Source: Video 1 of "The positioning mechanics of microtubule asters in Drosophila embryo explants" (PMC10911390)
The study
The authors draw cytosol from Drosophila embryos mutant for giant nuclei (gnu), in which the cell cycle is arrested in interphase but centrosomes keep duplicating, so microtubule asters exist independently of nuclei. Picolitre droplets of this cytosol (explants) are deposited on coated glass under halocarbon oil, and the authors ask what forces act on asters, using imaging, drugs, laser cutting and modelling.

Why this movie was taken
It is part of the basic, unperturbed description of asters in explants. Two separate explants are shown side by side: the left contains one aster, the right contains two. Magenta is RFP::β-Tubulin (microtubules); green is Spd2::GFP (centrosomes, the small bright dots at the aster centres). The larger round spheres are yolk droplets, visible through auto-fluorescence. Each frame is a maximum intensity projection of a confocal Z-stack, 4 frames per minute (one every 15 s); clock in min:s, from 00:00 to 19:45. Scale bars 10 µm; the two panels are at different magnifications.

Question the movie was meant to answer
How do asters behave over time relative to the explant boundary and, when there are two, relative to each other?

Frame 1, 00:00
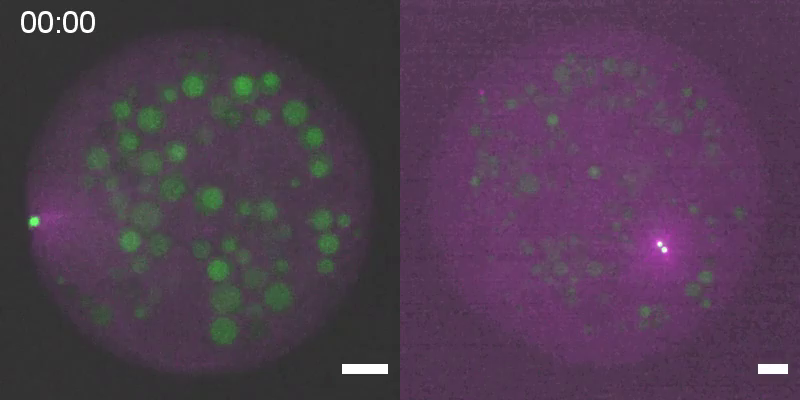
Each explant is a membrane-free droplet of embryo cytosol in which *gnu* arrest uncouples centrosomes from nuclear division. A centrosome, marked by Spd2, recruits and activates the machinery that nucleates microtubules. These grow outward with their plus ends leading, forming a radial aster. In the intact syncytial embryo, asters help space nuclei evenly. Here there are no nuclei and no native cell cortex, so the movie asks what an aster does on its own, against the droplet boundary and against a neighbour. Microtubules pushing on the boundary or on each other, motors pulling through the cytoplasm, and crosslinkers such as Feo/PRC1 with kinesins acting where asters overlap are all candidate forces.

Both explants start far from a balanced arrangement. In the single-aster droplet, the centrosome sits right at the boundary and its tubulin signal fans only inward, so the aster is lopsided and any push from the edge would drive it toward the interior. In the other, larger droplet, two centrosomes lie about 2–3 µm apart, off-centre, inside one shared tubulin halo. They are probably a recently duplicated pair just beginning to separate, though a single frame cannot show that. Yolk droplets are scattered through both explants and may act as obstacles or as tracers of cytoplasmic flow.

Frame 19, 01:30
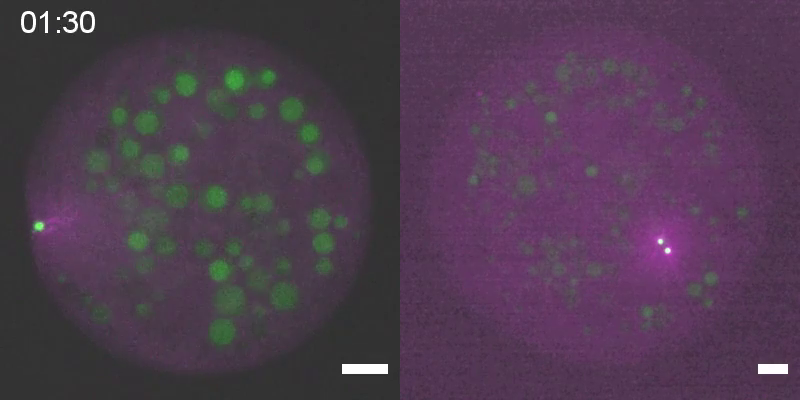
The sister pair has begun to separate, while the lone aster mostly slides along the boundary before it starts to leave. For about the first minute its centrosome shifts more than 1 µm sideways with no clear inward gain. Only after about 01:15 does it begin to come in, and it ends less than 1 µm farther from the edge. Its tubulin still fans mainly inward with a few brighter strands. Microtubules pushing against the nearby edge could drive the departure, but motors pulling on the long inward microtubules would give the same direction.

The yolk shows that the cytoplasm is already circulating. Droplets about 20–25 µm ahead of the aster drift inward by 1.5–2 µm, while those in the upper part of the explant stream back toward the aster's side. This flow outpaces the aster's own inward movement, so an aster simply shoving cytoplasm forward explains it poorly. Motors or microtubules moving cytoplasm inward, or an independent bulk flow that helps carry the aster, fit better.

In the other explant, the two Spd2-marked centrosomes have separated from roughly 3 to 4 µm while their midpoint barely moved. This supports a pair pushing each other apart, probably through their overlapping microtubules, rather than drifting together.

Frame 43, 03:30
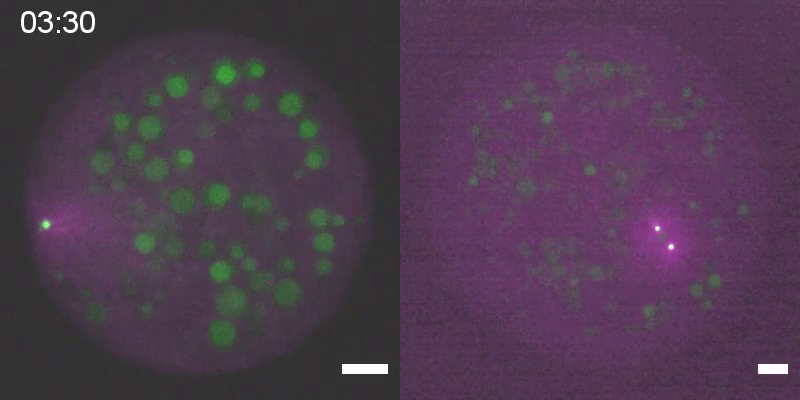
The two sister asters are now being driven apart strongly. Their Spd2-marked centrosomes go from about 4 to 8 µm apart in two minutes, with the largest gain near the end. Both remain within one tubulin halo, so their microtubules probably still overlap, allowing them to push directly or through sliding motors; outward pulling is also possible.

The separation is no longer symmetric. The centrosome farther from the nearby edge moves over twice as far as its sister, shifting the midpoint by 2–3 µm. Boundary resistance is not an obvious reason, because the outer centrosome is still about 26 µm from the visible edge. Nearby yolk shifts by at most about 1.5 µm and in mixed directions, so flow alone does not explain the bias either; the sisters may differ in strength or drag.

The single aster moves inward steadily at about 1 µm/min. Yolk advances ahead of it, rises along the far side and returns along the upper rim, a recirculating flow. Some rim droplets outpace the aster, which weakens the idea that its push alone drives this flow and suggests that bulk cytoplasmic motion helps carry it.

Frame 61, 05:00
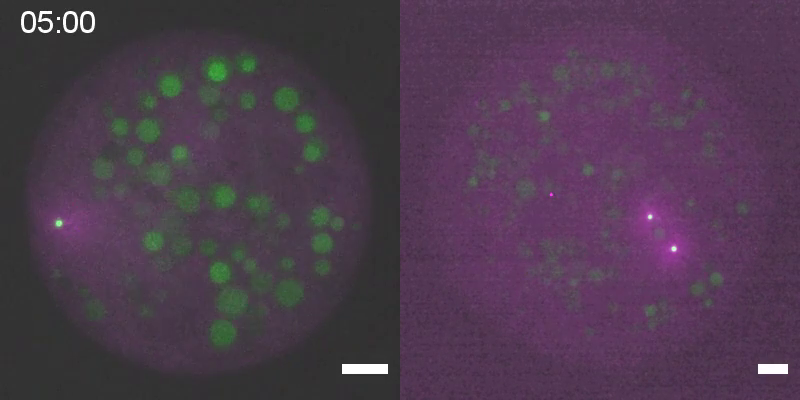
Both the single aster and the sister pair now outrun the nearby yolk, which weakens the idea that bulk flow simply carries them and points to forces acting on the asters themselves. The lone centrosome advances about 2.8 µm, roughly twice its earlier speed. Yolk 20–30 µm ahead moves 1–2 µm, and that deeper in mostly less. Rim droplets still stream back, but no longer faster than the aster, so it may be helping drive the circulation. As space opens behind it, tubulin signal builds up on the edge side and the halo becomes rounder, suggesting that microtubules now grow rearward too and could push on the boundary. Its forward tubulin does not extend or brighten, so longer inward microtubules are not seen to accompany the speed-up.

The sisters separate from about 8 to 13 µm, and their shared tubulin halo resolves into two centres with a yolk droplet between them. The inner aster does most of the travelling, about 4.5 µm against 1 µm for its sister, while surrounding yolk shifts by about 1 µm or less. Mutual repulsion fits the separation best, and fainter overlapping microtubules probably still transmit it, though cytoplasmic pulling remains possible. Repulsion alone does not explain why the outer aster yields so little, since it is still about 25 µm from the visible edge.

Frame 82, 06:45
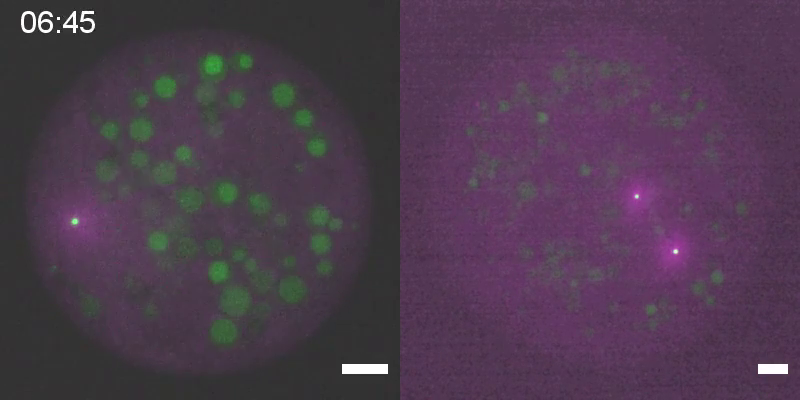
The sister asters keep moving apart fast, then begin to slow as their dense halos become distinct. Their centrosomes go from about 13 to 23 µm apart, at roughly 6 µm/min until 06:00 and nearer 4 µm/min afterwards, once they are about 19 µm apart. That easing is what repulsion through thinning microtubule overlap would predict, and a faint tubulin bridge still links them. The inner aster covers about 8 µm toward the middle of the explant, while its sister moves only about 1 µm toward the edge. Cytoplasmic pulling on the inner aster could also contribute, since its path leads into open cytoplasm. Flow is an unlikely main driver: the droplet between the sisters shifts only about 1 µm, and one beside the inner aster moves slightly backward, as if filling the space it left.

The single aster holds its pace at about 2 µm/min and is now some 10 µm from the nearest edge, behind a rounder halo. Pushing remains possible if rearward microtubules reach that far. Yolk ahead advances only about 1 µm while rim droplets stream back, consistent with the aster displacing cytoplasm.

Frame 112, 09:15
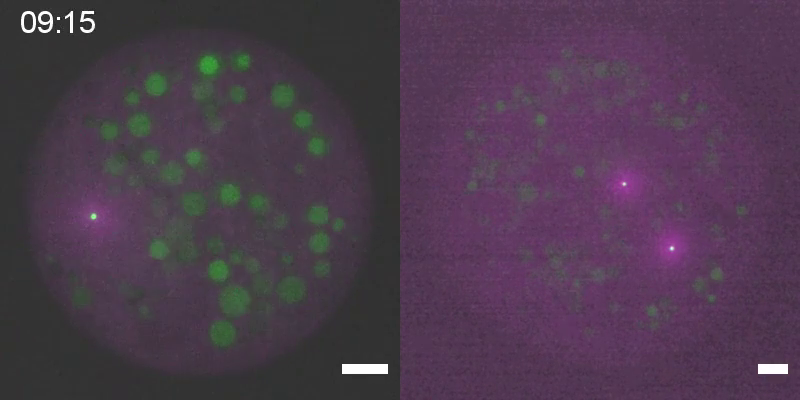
The force separating the sister asters is fading. Their centrosomes go from about 23 to 27 µm apart, but most of that gain comes in the first 45 s. Afterwards they separate by under 1 µm/min, as expected if pushing depends on microtubule overlap that thins with distance. The tubulin bridge is no longer clear.

The inner aster still travels about 6 µm, into the middle of the explant. Its sister, nearly stationary at first, later moves 1–2 µm away from the nearby edge and follows the inner aster. Yolk on the edge side shifts by 1 µm or less, but the droplet between the sisters moves about 1.5 µm the same way and another beside them sweeps nearly 3 µm into the space behind the inner aster. Cytoplasm drawn in behind that aster could therefore carry its sister along. A push from the edge is less obvious, because it would have to act over some 25 µm; pulling through the cytoplasm is also possible.

The single aster advances about 4 µm and slows from over 2 to nearer 1.2 µm/min, now about 14 µm from the edge. Its tubulin halo has become almost as bright behind as ahead, so the forces on it may simply be growing more even; yolk ahead could also resist it. Yolk on both flanks returns toward the rear as the aster advances, consistent with displaced cytoplasm flowing around it.

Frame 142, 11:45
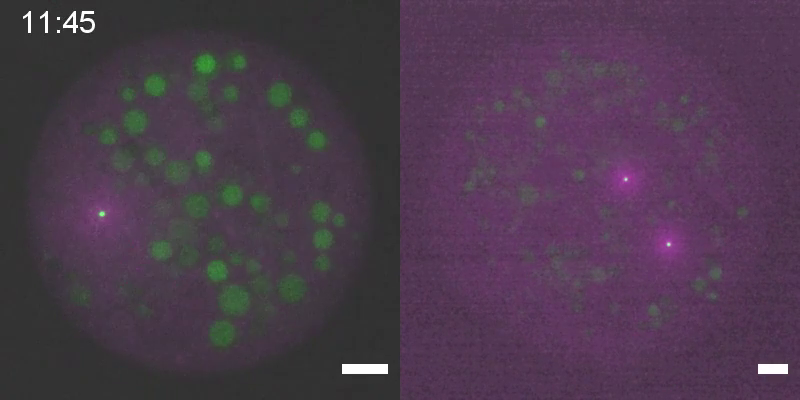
Both systems are settling toward positions where the forces nearly balance. The sister asters hold a spacing of about 26–27 µm; any slight closing is close to measurement error. As a pair they still move 1.5–2 µm the same way, the outer one leaving its nearby edge and the inner one shifting alongside. The yolk droplet between them and one beside them drift 2–3 µm in broadly the same direction, while yolk on the edge side hardly moves. Local cytoplasmic flow can therefore explain much of this shared shift. A push from the edge would have to reach about 26 µm, so it is the weaker explanation, and pulling through the cytoplasm remains possible.

The single aster advances about 2 µm, mostly in the first 75–90 s at roughly 1 µm/min, and then nearly stalls. It sits about 16–17 µm from the nearest edge, still well short of the explant's centre. Its tubulin halo is now equally bright front and rear, so it stalls about when its microtubules stop being lopsided, which fits weak or balanced forces on the two sides. Some yolk ahead keeps moving inward after the aster slows, and rim droplets still creep back, so the circulation is not simply cytoplasm displaced by the aster.

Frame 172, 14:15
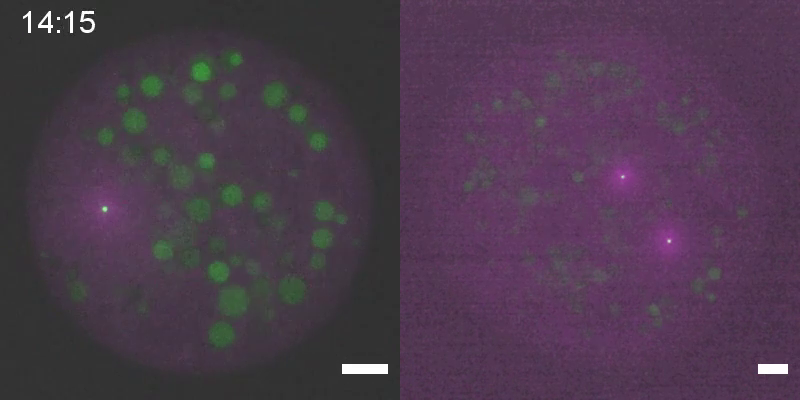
The lone aster and the pair both stay close to the positions they had settled into, which suggests that the forces on them are now weak and nearly balanced. The single aster hardly moves for the first 75–90 s, then creeps somewhat less than 1 µm farther, ending roughly 17 µm from the nearest edge. Pulling that grew with microtubule length should keep drawing it toward the explant's centre, still some 20 µm away, so this near-stall weakens that model and fits a short-range edge push that has faded. Yolk ahead could also be resisting it. Some rim droplets still drift about 1 µm, so residual flow persists without substantial aster movement.

The sister asters hold their spacing at about 26 µm, so the slight closing suspected earlier has not continued. Both shift about 1 µm in broadly the same direction, mostly after 13:15. The droplets between and beside them drift about 1 µm in that direction too, while edge-side yolk barely moves, so this shared shift may be slow flow rather than a force on the asters. Residual repulsion through sparse microtubules could maintain their distance, but two asters simply left with little net force would look similar.

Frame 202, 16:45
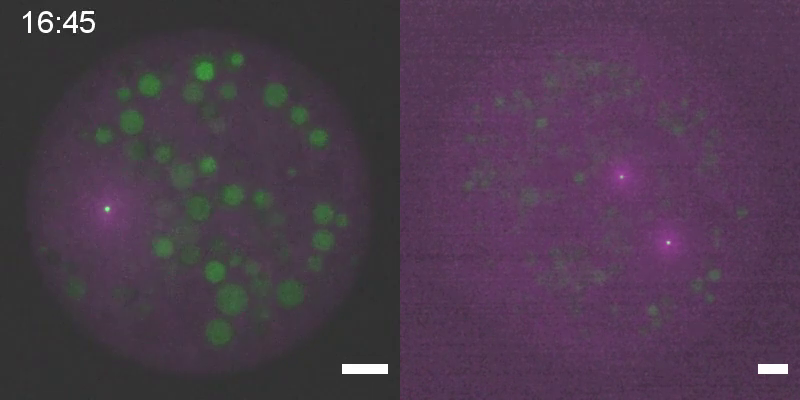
Both explants are now close to mechanical rest, and this is not because the asters have fallen apart. Each Spd2-marked centrosome keeps a dense tubulin halo, so it is probably still nucleating microtubules that turn over while the net force on the aster stays small.

The single aster creeps only about 0.5 µm inward over 2.5 minutes, remaining about 17 µm from the nearest edge and well short of centre. This prolonged stall further favours a short-range edge push over length-dependent pulling, though resistance from yolk ahead is not excluded. Most yolk droplets shift by less than 1 µm, so the circulation has faded too. That is compatible with the aster having driven part of the flow, or with an independent flow dying out.

The sisters stay about 27 µm apart, with no change beyond measurement error. A second spot beside the outer centrosome at 14:30 does not persist, so there is no evidence of another duplication.

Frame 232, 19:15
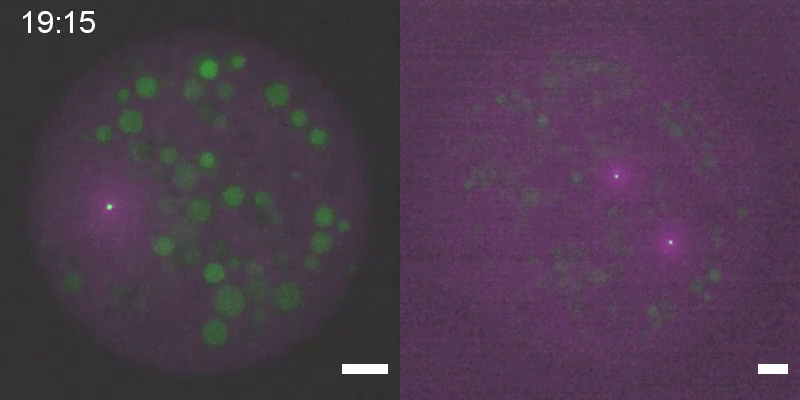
Both systems stay near mechanical rest, and what remains is slow creep. The lone aster gains only about 0.5 µm and holds roughly 17–18 µm from the nearest edge, still well off-centre. A few droplets, one between aster and explant centre and several along the rim and lower side, drift about 1 µm, so slow circulation persists without carrying the aster far. The stall continues to favour a short-range edge push, although yolk ahead could still resist the aster.

The sisters are less static than before: their spacing grows from about 27 to 28 µm. The outer aster shifts slightly toward its edge before 17:30, and the inner one moves nearly 2 µm, mostly after 18:15. Weak residual repulsion could contribute, but the inner aster travels obliquely to the line joining them, and a droplet ahead of it moves nearly 1 µm the same way. Local flow or fluctuating forces are therefore equally plausible. Dense tubulin halos persist around all three centrosomes, so loss of the asters does not explain the slowdown.

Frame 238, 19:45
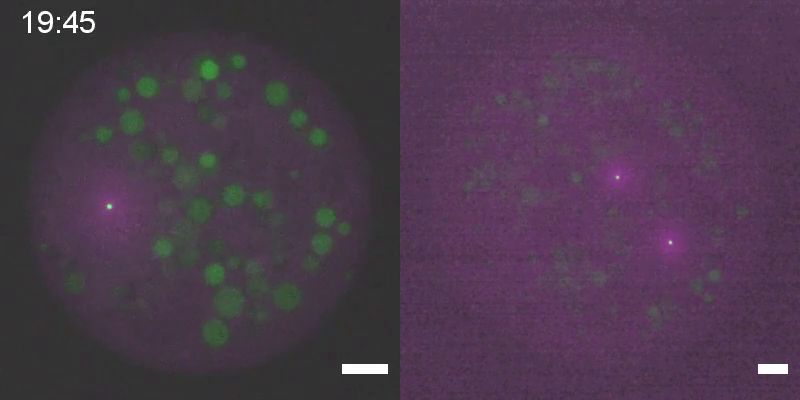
The movie ends with both systems still near mechanical rest. Over these 30 s the lone aster does not measurably move. It stays about 18 µm from its nearest edge and nearly 20 µm short of the explant's centre, and the yolk around it hardly shifts.

The inner sister moves about 0.5 µm, partly back toward its neighbour, and the spacing stays near 28 µm, with changes close to measurement error. This gives no support to renewed repulsion and makes the recent widening look more like a fluctuation.

Across the whole movie, both systems start slowly, speed up, and then stall at a distance from the edge or from each other while keeping dense tubulin halos. Short-range repulsion, probably through microtubules that thin out with distance, explains the slowing and stalling most simply. The early acceleration needs something more, such as growing overlaps, recruited motors or release from confinement at the edge. Motion alone cannot exclude pulling opposed by yolk; cutting or inhibiting microtubules and motors would be needed.

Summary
In these explants, each Spd2-marked centrosome organises a radial microtubule aster without a nucleus. Forces on the aster may come from the boundary, its neighbour and the surrounding cytoplasm. The lone aster started at the edge with microtubules fanning inward. It slid along the edge for about a minute, then moved in at about 1 µm/min, sped up to about 2 µm/min from roughly 04:00 to 08:00, and nearly stalled from about 11:00, when its tubulin halo had become even front to rear. It ended about 18 µm from the edge, nearly 20 µm short of the centre. The sister centrosomes began about 3 µm apart and separated at under 1 µm/min at first, peaking near 6 µm/min between 05:00 and 06:00. They reached about 27 µm by 09:15, then held 26–29 µm. All three asters kept dense tubulin halos, so they stalled without falling apart. Both systems started slowly and accelerated, so repulsion that simply weakens with distance is incomplete.

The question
The movie answers the descriptive question clearly for these two explants, but generality and mechanism only partly. An aster at the boundary moves inward and settles off-centre (00:00, 05:00, 09:15, 16:45). Two neighbours move apart, then hold a nearly constant spacing (same frames), with only small fluctuations to 19:45. How a pair responds to the boundary is less clear. The outer sister stayed roughly 24–30 µm from the visible edge, beyond the lone aster's stall distance, and its later drift inward went with yolk moving the same way. Net repulsion fits both explants, but one example of each cannot separate microtubule pushing, motor sliding, cytoplasmic pulling and yolk resistance. Companion movies from the same study help. A buffer-treated pair also separates and then holds, at about 34 µm, while a colchicine-treated pair does not stay apart, so separation needs microtubules. When a lone aster's microtubules are cut short on one side and left longer on the other, it moves about 5 µm toward the short side, as pushing predicts and length-dependent pulling does not. That aster had settled near its explant's centre, so the off-centre stall here is not general.

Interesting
1. Both systems accelerated before slowing. Sliding motors and crosslinkers may have been accumulating in overlaps, rearward microtubules may have been growing against the edge, or early confinement or drag may have been relieved. In the lone aster, rearward tubulin rose while forward tubulin did not extend, which argues against longer inward microtubules. I am fairly sure of the speeds, unsure of the cause. Published work places Feo and the kinesin Klp3A in antiparallel overlaps between centrosomes in the Drosophila syncytium (reviewed in PMC10627822). Tracking plus ends with EB1 and imaging Feo from the start, in many explants, would test this.

2. The inner sister travelled about 26 µm net, the outer only about 3 µm. The explant surface above the outer aster may be closer than its projected edge, yolk may block it, or the asters may differ in strength. The asymmetry is certain, its cause unknown. Three-dimensional boundary maps and ablation of either centrosome would help.

3. The Spd2 spots lose well over half their signal by the end, while the tubulin halos persist. This could mean loss of pericentriolar material, but bleaching or a depth change is at least as likely. In companion explants Spd2 falls by about a third with buffer and rises with azide, though exposure may differ. Reduced-exposure controls and FRAP of Spd2 would distinguish these.

